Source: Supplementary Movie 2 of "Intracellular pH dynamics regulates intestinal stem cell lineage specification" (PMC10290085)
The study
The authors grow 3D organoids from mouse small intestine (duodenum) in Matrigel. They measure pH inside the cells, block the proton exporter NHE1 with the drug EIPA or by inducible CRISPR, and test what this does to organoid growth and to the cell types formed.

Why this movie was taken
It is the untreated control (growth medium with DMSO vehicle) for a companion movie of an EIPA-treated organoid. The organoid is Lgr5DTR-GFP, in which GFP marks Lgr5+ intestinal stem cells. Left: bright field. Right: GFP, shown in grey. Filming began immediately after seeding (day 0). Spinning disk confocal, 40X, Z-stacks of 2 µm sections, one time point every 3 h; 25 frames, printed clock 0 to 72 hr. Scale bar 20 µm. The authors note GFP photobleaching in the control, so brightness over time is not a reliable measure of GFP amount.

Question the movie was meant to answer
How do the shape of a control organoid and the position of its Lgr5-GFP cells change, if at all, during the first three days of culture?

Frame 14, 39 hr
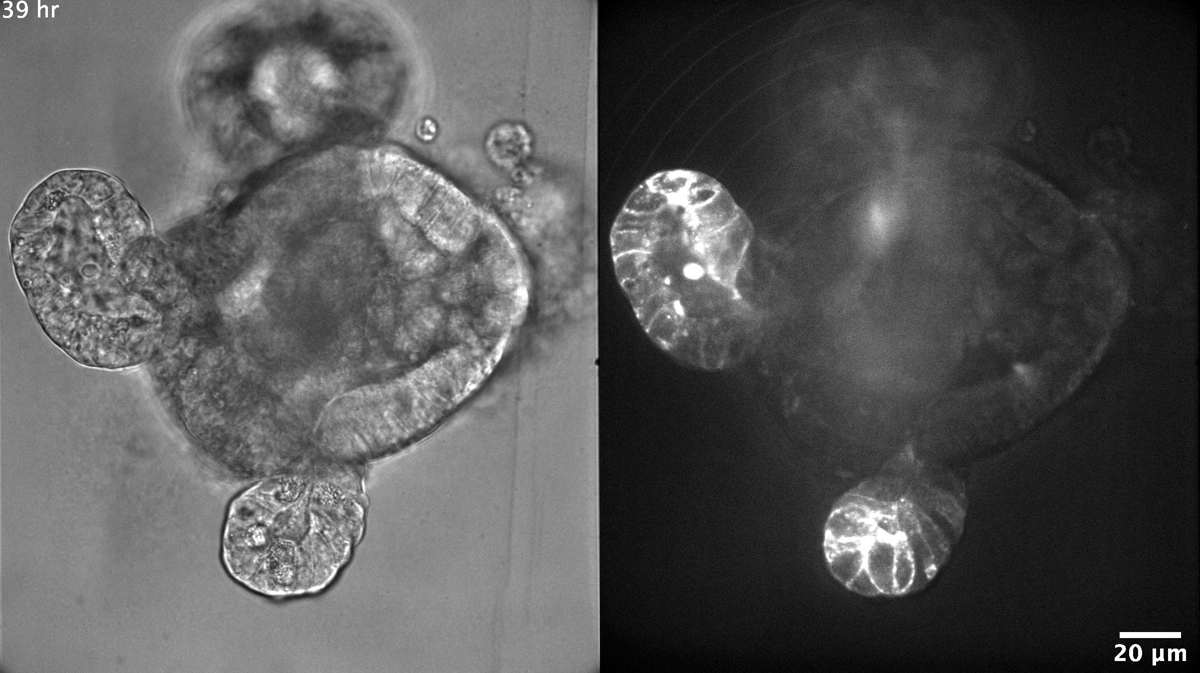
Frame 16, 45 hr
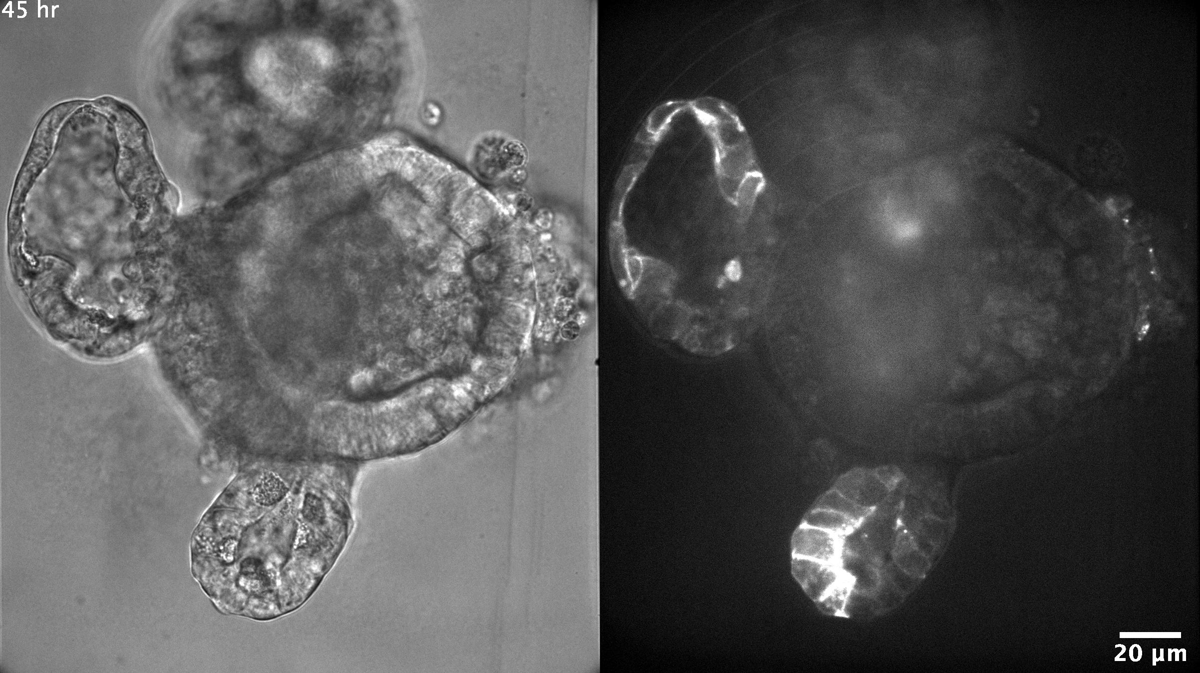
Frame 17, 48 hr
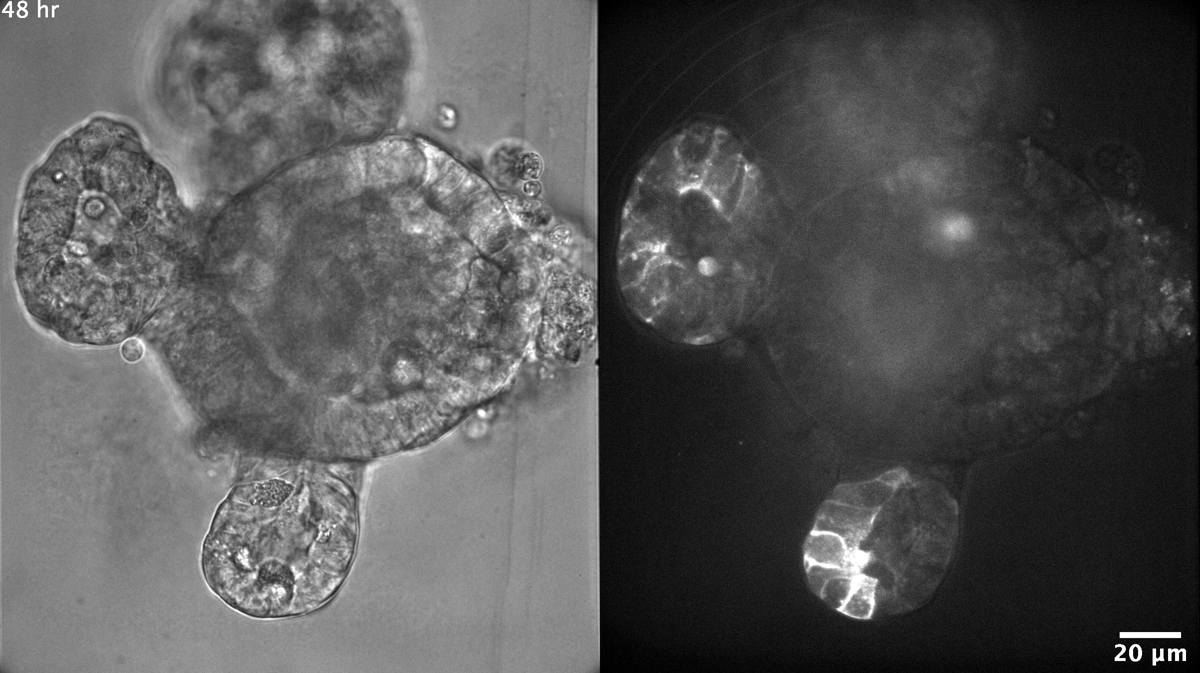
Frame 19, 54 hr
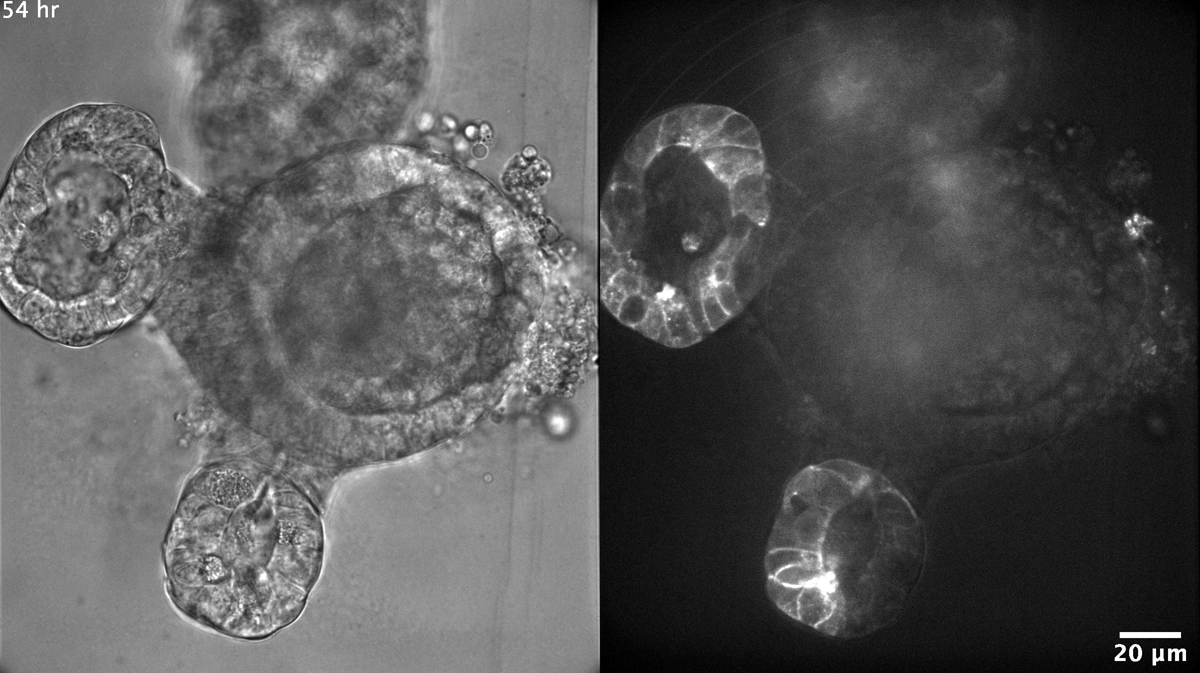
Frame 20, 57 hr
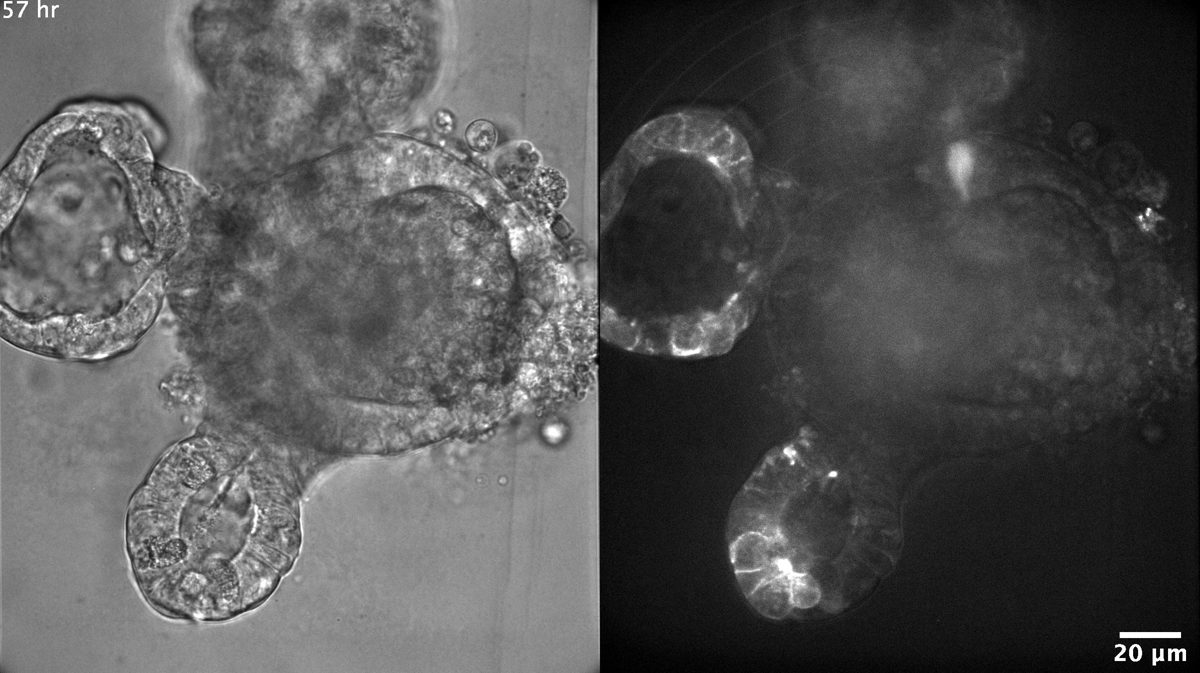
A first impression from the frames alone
Crypts inflate one after another while the body does not, as if each were a semi-independent fluid compartment. Seen: the flank crypt lumen stays narrow to 42 hr, becomes a large cavity by 45 hr, appears smaller at 48 hr, then enlarges again from 51 hr and strongly by 57 hr. The first crypt opens mainly from 54 to 63 hr. The body does not swell visibly, and its sectioned lumen looks smaller late than at 45 hr. Inference: if all lumens were freely connected at one pressure, only a difference in wall compliance would make a single crypt expand. Otherwise the necks may act as valves, the crypts may secrete locally, or body fluid may be pushed into crypts that have softened. Mucus-like material in the first crypt's neck is a possible plug. The true size of the 48 hr deflation is unknown because the section changed.

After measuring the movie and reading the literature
Two mini-gut crypts hollowed at different times
In one untreated mini-gut, the two crypts that could be measured opened wide cavities at different times, while the central cavity did not measurably shrink; whether each crypt is a separate fluid compartment was not and cannot be tested in this film.

The tests that would decide this finding, 3D lumen volumes and a tracer across the crypt neck, cannot be run on a single displayed section every 3 h. Compartment independence is therefore untested.

What is seen: both measurable crypts of this one organoid (2 of 2; the third is out of focus) open wide lumens, at different times. The flank lumen measures 354 µm² at 42 h, 1963 at 45 h, 291 at 48 h, then 998 and 1271 before leaving the frame from 57 h. The first crypt stays near 340 µm² from 48 to 54 h and opens mainly from 57 to 63 h, to 1335 µm². The lag is about 15 h from the 45 h frame, but only 6-9 h from the flank's sustained opening.

The flank inflation at 45 h is well supported: its free wall thins from a median 16.1 to 8.1 µm, with flattened cells beside columnar ones, whereas an oblique cut would thicken it. The 48 h fall, one event in 1 of 2 crypts, is not secure. The margin is blurred, and focus varies throughout. A uniform shell predicts a lumen ratio of 0.65, against 0.15 observed, but thicker caps would explain it. The sharper 54 h frame has a thicker wall than 45 h, favouring partial deflation; yet automatic areas at the two times are nearly equal at one threshold (970 and 898 µm²).

The reader's contrast with the body is not upheld. Its lumen section grows 41% from 33 to 45 h and is about 22% larger at 72 h than at 45 h, with blurred edges. Body and crypts enlarge together for part of the time.

Best explanation, inferred: lumens fill while crypt walls yield at different times. Connected lumens with unequal walls suffice. A narrow neck and granular strand exist in the first crypt, not the one that opened first.

It does not repeat: 0 of 2 short untreated movies and 0 of 2 EIPA movies, where the body swells instead.

The text passages read do not discuss crypt lumens. Fig. 2a shows hollow late crypts but skips 45-48 h. The nearest opened paper, PMC11999871, links organoid lumen volume to crypt shape; PMC6054609 shows transient dilation of injured crypts in vivo. What remains new is asynchronous opening of two budded crypts in one organoid: a modest case of a known kind.

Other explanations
1. Section moving through a crypt: about 15% as the whole explanation; about 45% as the main cause of the 48 h dip. FOR: blurred margin at 48 h; 42 h also fits partly (outer shrinkage predicts a lumen ratio of 0.29, observed 0.18); automatic areas at 45 and 54 h nearly equal at one threshold. AGAINST: at 48 h a homothetic ellipsoid predicts 0.65, observed 0.15; at 54 h, with a sharper margin, the wall is thicker (13.8 against 8.1 µm) and lumen/outer lower (.37 against .52). Not decisive: a shell with thicker caps (inner half-depth 0.46 of outer, not 0.72) gives the 48 h value.
2. Separate compartments through a neck valve or mucus plug (about 15%). FOR: different timing; narrow tapering neck and a granular strand in the first crypt. AGAINST: connected lumens with unequal walls give the same timing; the strand is not in the crypt that opened first; no tracer; overlapping enlargement of body and crypts.
3. Body fluid pushed into softened crypts (about 7%). AGAINST: body section grows or stays level. FOR: body outline falls about 8% from 51 to 72 h, within combined edge error; body depth unmeasured.
4. Growth of crypts without inflation (about 8%). FOR: outlines grow and first-crypt walls stay columnar. AGAINST: flank wall thinning and the 354 to 1963 µm² jump in 3 h.
Possible contributor, no separate share: weakened body wall, since cells and debris gather on its right side from 42-45 h; no leak or collapse was seen.

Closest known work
Nearest opened: PMC11999871 (passages). Same: intestinal organoid lumen volume and region-specific wall mechanics set crypt shape. Differs: models one closed lumen; PGE inflation opens bulged crypts, while budded crypts resist. What is left as new: in 1 untreated organoid, 2 already budded crypts open wide lumens at different times.
PMC6054609 (passages): in vivo crypt lumens dilate to about 142% of baseline circumference 1 h after laser ablation and return towards baseline; unablated neighbours do not. Same: transient single-crypt lumen dilation. Differs: injury-triggered, outer diameter constant, open gut.
PMC12164025 (passages): commentary on bistability. PMC9388485 (passages): 3D lumen segmentation; passages read do not report crypt-by-crypt inflation. PMC6389922 (passages): Paneth secretion; passages read do not report crypt ballooning. PMC10997591 (not opened, abstract): gut organoids inflate by ion-driven water flux.
Ten searches returned no paper on sequential crypt inflation; they match titles and abstracts of open papers only. A recalled paper on inflation-collapse in intestinal organoids was not returned, an unread lead.

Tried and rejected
Body loss feeding crypt gain: unsupported in section; depth not measured. Pure focus shift for 45-48 h: disfavoured, not excluded. Automatic GFP threshold: same ranking at three thresholds for 45, 54, 51 and 48 h, but unreliable in size and with only a small 45/54 h difference at the loosest one. First-crypt polygon at 54 h in a check was misplaced; replaced. Drift and duplicates: none found. Volumes: equivalent-sphere guesses only, not used for a balance. EIPA swelling: by eye, not segmented. Not run because the data are absent: 3D volumes, tracer, neck closure, secretion tests.

